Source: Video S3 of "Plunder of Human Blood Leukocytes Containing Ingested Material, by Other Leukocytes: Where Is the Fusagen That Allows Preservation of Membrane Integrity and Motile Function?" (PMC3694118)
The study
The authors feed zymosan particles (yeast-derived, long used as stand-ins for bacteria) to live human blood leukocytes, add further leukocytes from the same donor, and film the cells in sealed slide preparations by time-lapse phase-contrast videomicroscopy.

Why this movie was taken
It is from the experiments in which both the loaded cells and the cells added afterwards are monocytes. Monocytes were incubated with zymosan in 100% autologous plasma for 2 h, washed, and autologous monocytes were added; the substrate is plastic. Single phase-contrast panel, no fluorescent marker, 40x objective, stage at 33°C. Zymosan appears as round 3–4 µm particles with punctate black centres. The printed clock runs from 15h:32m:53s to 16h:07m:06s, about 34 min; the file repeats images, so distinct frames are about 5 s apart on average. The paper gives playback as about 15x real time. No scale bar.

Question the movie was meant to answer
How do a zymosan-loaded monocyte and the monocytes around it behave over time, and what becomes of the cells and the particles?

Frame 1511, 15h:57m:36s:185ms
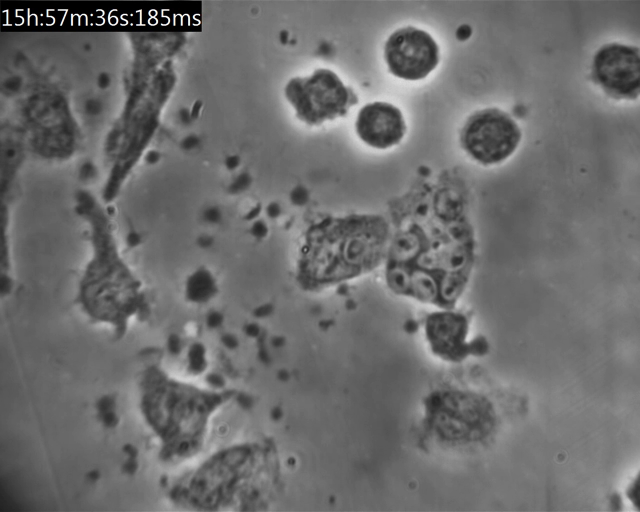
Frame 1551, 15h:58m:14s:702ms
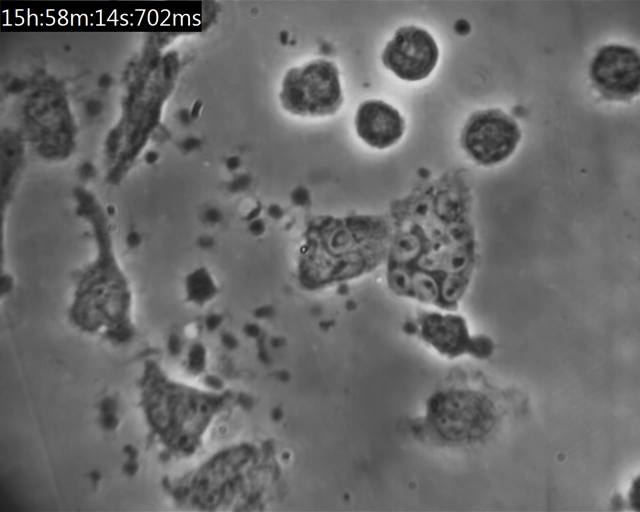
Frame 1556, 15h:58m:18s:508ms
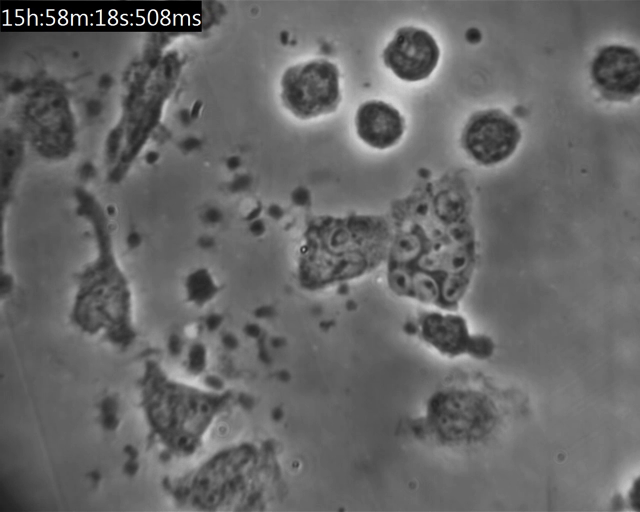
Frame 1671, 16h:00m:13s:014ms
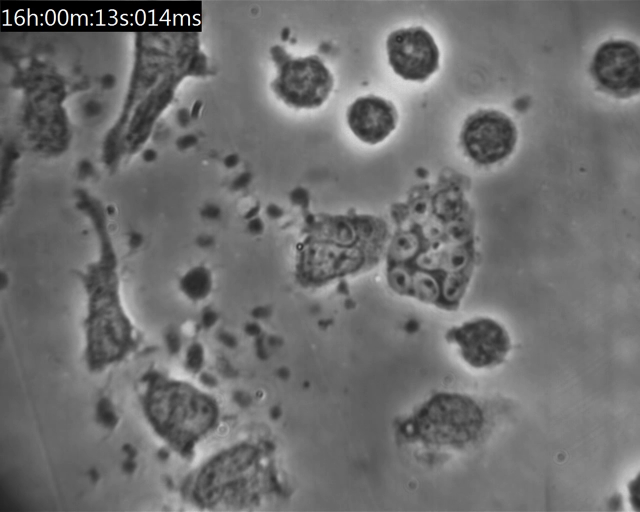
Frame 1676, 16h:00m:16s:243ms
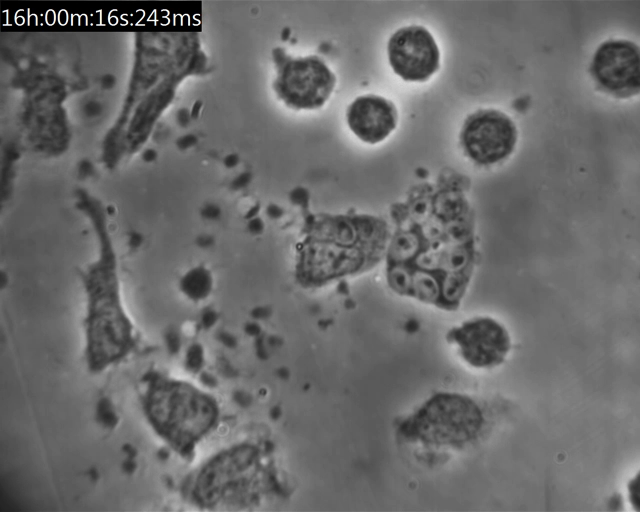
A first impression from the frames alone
Monocyte reverses by emptying its body into its own trailing knob. Seen: the knob persists for over 20 min and often trails. At 15h:59m:14s the cell is an even dumbbell, and by 16h:00m:13s the knob has become the rounded body while the old body is a small remnant. Established: a persistent rear knob is usually read as a uropod, and reversal usually means a new front forming. Inference: pressure-driven flow of cytoplasm, and possibly the nucleus, through a neck lets the rear become the cell body without a pivot.

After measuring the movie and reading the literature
Crawling blood cells round up inside their knob
In one film, three white blood cells each passed their contents through a narrow neck into a small knob that swelled to become the cell body, and the two that could be measured afterwards stayed round and almost still instead of crawling off in reverse.

What could not be tested comes first: nothing in this film marks nucleus, actin, myosin or viability, so cause and mechanism are inference. The test of whether the knob trails did not support it for the named cell (37% trailing, 49% leading, contaminated by other protrusions).

The event itself is real. The named leukocyte carried a small knob for over twenty minutes. At about 15:58 the knob was 12% of the outline area; some 90 s later it was 61%, and the old body dwindled to a stub that was absorbed. Total area stayed within about 7%, no second cell came or went, and the knob kept its place while the centroid moved about 36 pixels to it. One cell moved into its own knob.

It happened in 3 cells of this movie, found by looking and not by a full census: two measured, the third by eye at the frame edge. Only the first had a knob for more than 20 min; the second's was a few minutes old. In the named cell and, by eye, the third, the knob swelled smooth and dark before granules entered. In the second this order is not clear, and in a small lobe edge signal may exaggerate it.

'Reverses' is not supported. Both cells that could be measured ended round and nearly still: net 7 pixels in 5.5 min and 5 pixels in 24 min, like cells that were round throughout. The third rounds too, but its clipped centroid wanders, so I do not count it as arrested.

I read this as rounding into a fixed knob. Bleb-like, pressure-driven filling of a uropod is one mechanism; plain retraction to the firmest anchor fits almost as well. The sealed chamber, where the authors say monocytes soon swell or become mummified, may be the trigger, and the second cell's later enlargement leans that way. Contact with the loaded cell preceded the event only in the named cell.

The paper does not discuss it. Figure 3, the only figure of this experiment, shows the named cell at its edge, irregular and then round, without comment. Of four other movies, sampled coarsely, none gave a clear case, and one densely followed knobbed cell did not convert.

The nearest paper I opened describes stopped T cells whose centroid oscillates towards the uropod. What remains new is one-way filling of a necked knob that becomes the resting cell, in three cells of one film: a vivid case of known rounding and bleb mechanics, of modest interest until it is labelled and counted.

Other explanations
1) Two cells rather than one: about 2%. One outline, area steady across the event.
2) True polarity reversal, as first read: about 10%. The centroid does shift 36 px, under one cell diameter, towards the knob, but no new front and no travel follow: net 7 and 5 px. Cell 1 was followed only about 5.5 min.
3) Ordinary retraction and rounding towards the firmest anchor, without cortex yielding: about 40%. Same endpoint; weakened but not excluded by smooth swelling while the old body is still large.
4) Degeneration in the sealed chamber: about 30% as cause or trigger, compatible with 3 or with the best explanation. The paper says monocytes are fragile there and swell or become mummified, and cell 2's outline enlarges later (about 1700 to 2000 px). Against simple death: cell 1 keeps a mobile outline and small protrusions. No viability dye.
5) Nucleus already in the knob: about 5% for cell 1 (170-200 px smooth knob, granular body); untested without a label.
6) Contact with the loaded cell as trigger: possible for cell 1 (frames 1481-1541); no such contact seen for cells 2 and 3.
7) The cells are lymphocytes or PMN, not monocytes: cannot tell.
The shares in 3 and 4 overlap.

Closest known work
Nearest opened: PMC9090490 (passages). Mouse cytotoxic T cells in collagen; stop mode consists mainly of oscillating centroid movement towards the uropod, with extension forwards or sideways. Same: mass shifts rearward in a cell that is not advancing. Differs, and what is left as new: one-way filling of a necked knob until it is the whole cell, ending round, in human blood leukocytes on plastic; 3 cells in one movie, and the uropod identity is untested here.
PMC2808253 (opened, passages): T cells without microtubules lose stable uropods, turn often and bleb; ROCK inhibition restores polarity. Differs: drug-induced, no rear knob becoming the body.
PMC11068741 (opened, passages): THP-1 monocytes in channels, small blebs in front, myosin at the rear, no leader blebs. Differs: motile, opposite end.
Abstract only: PMC4328143 (stable-bleb cells, fast migration); PMC3808352 (failed uropod retraction in filamin-A-null neutrophils); PMC2928276 (T-cell stop with uropod loss).
Seven searches found no report of a leukocyte emptying into its own knob; the open search covers old leukocyte films poorly, so absence is weak evidence.

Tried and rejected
Sustained reversal: not seen in 2 of 2 measured cells. Two cells: rejected. Drift or splice: rejected. Upper-centre cell, frames 661-821, as a further repeat: rejected, it extends a protrusion and draws it back into its original trunk. First track of cell 2 began at wrong coordinates, redone in a check. Knob-versus-velocity test: did not support trailing, then failed. Cell 1 lobe values after frame 1617 discarded. Arrest of cell 3: dropped, as its centroid is clipped by the frame edge and wanders.

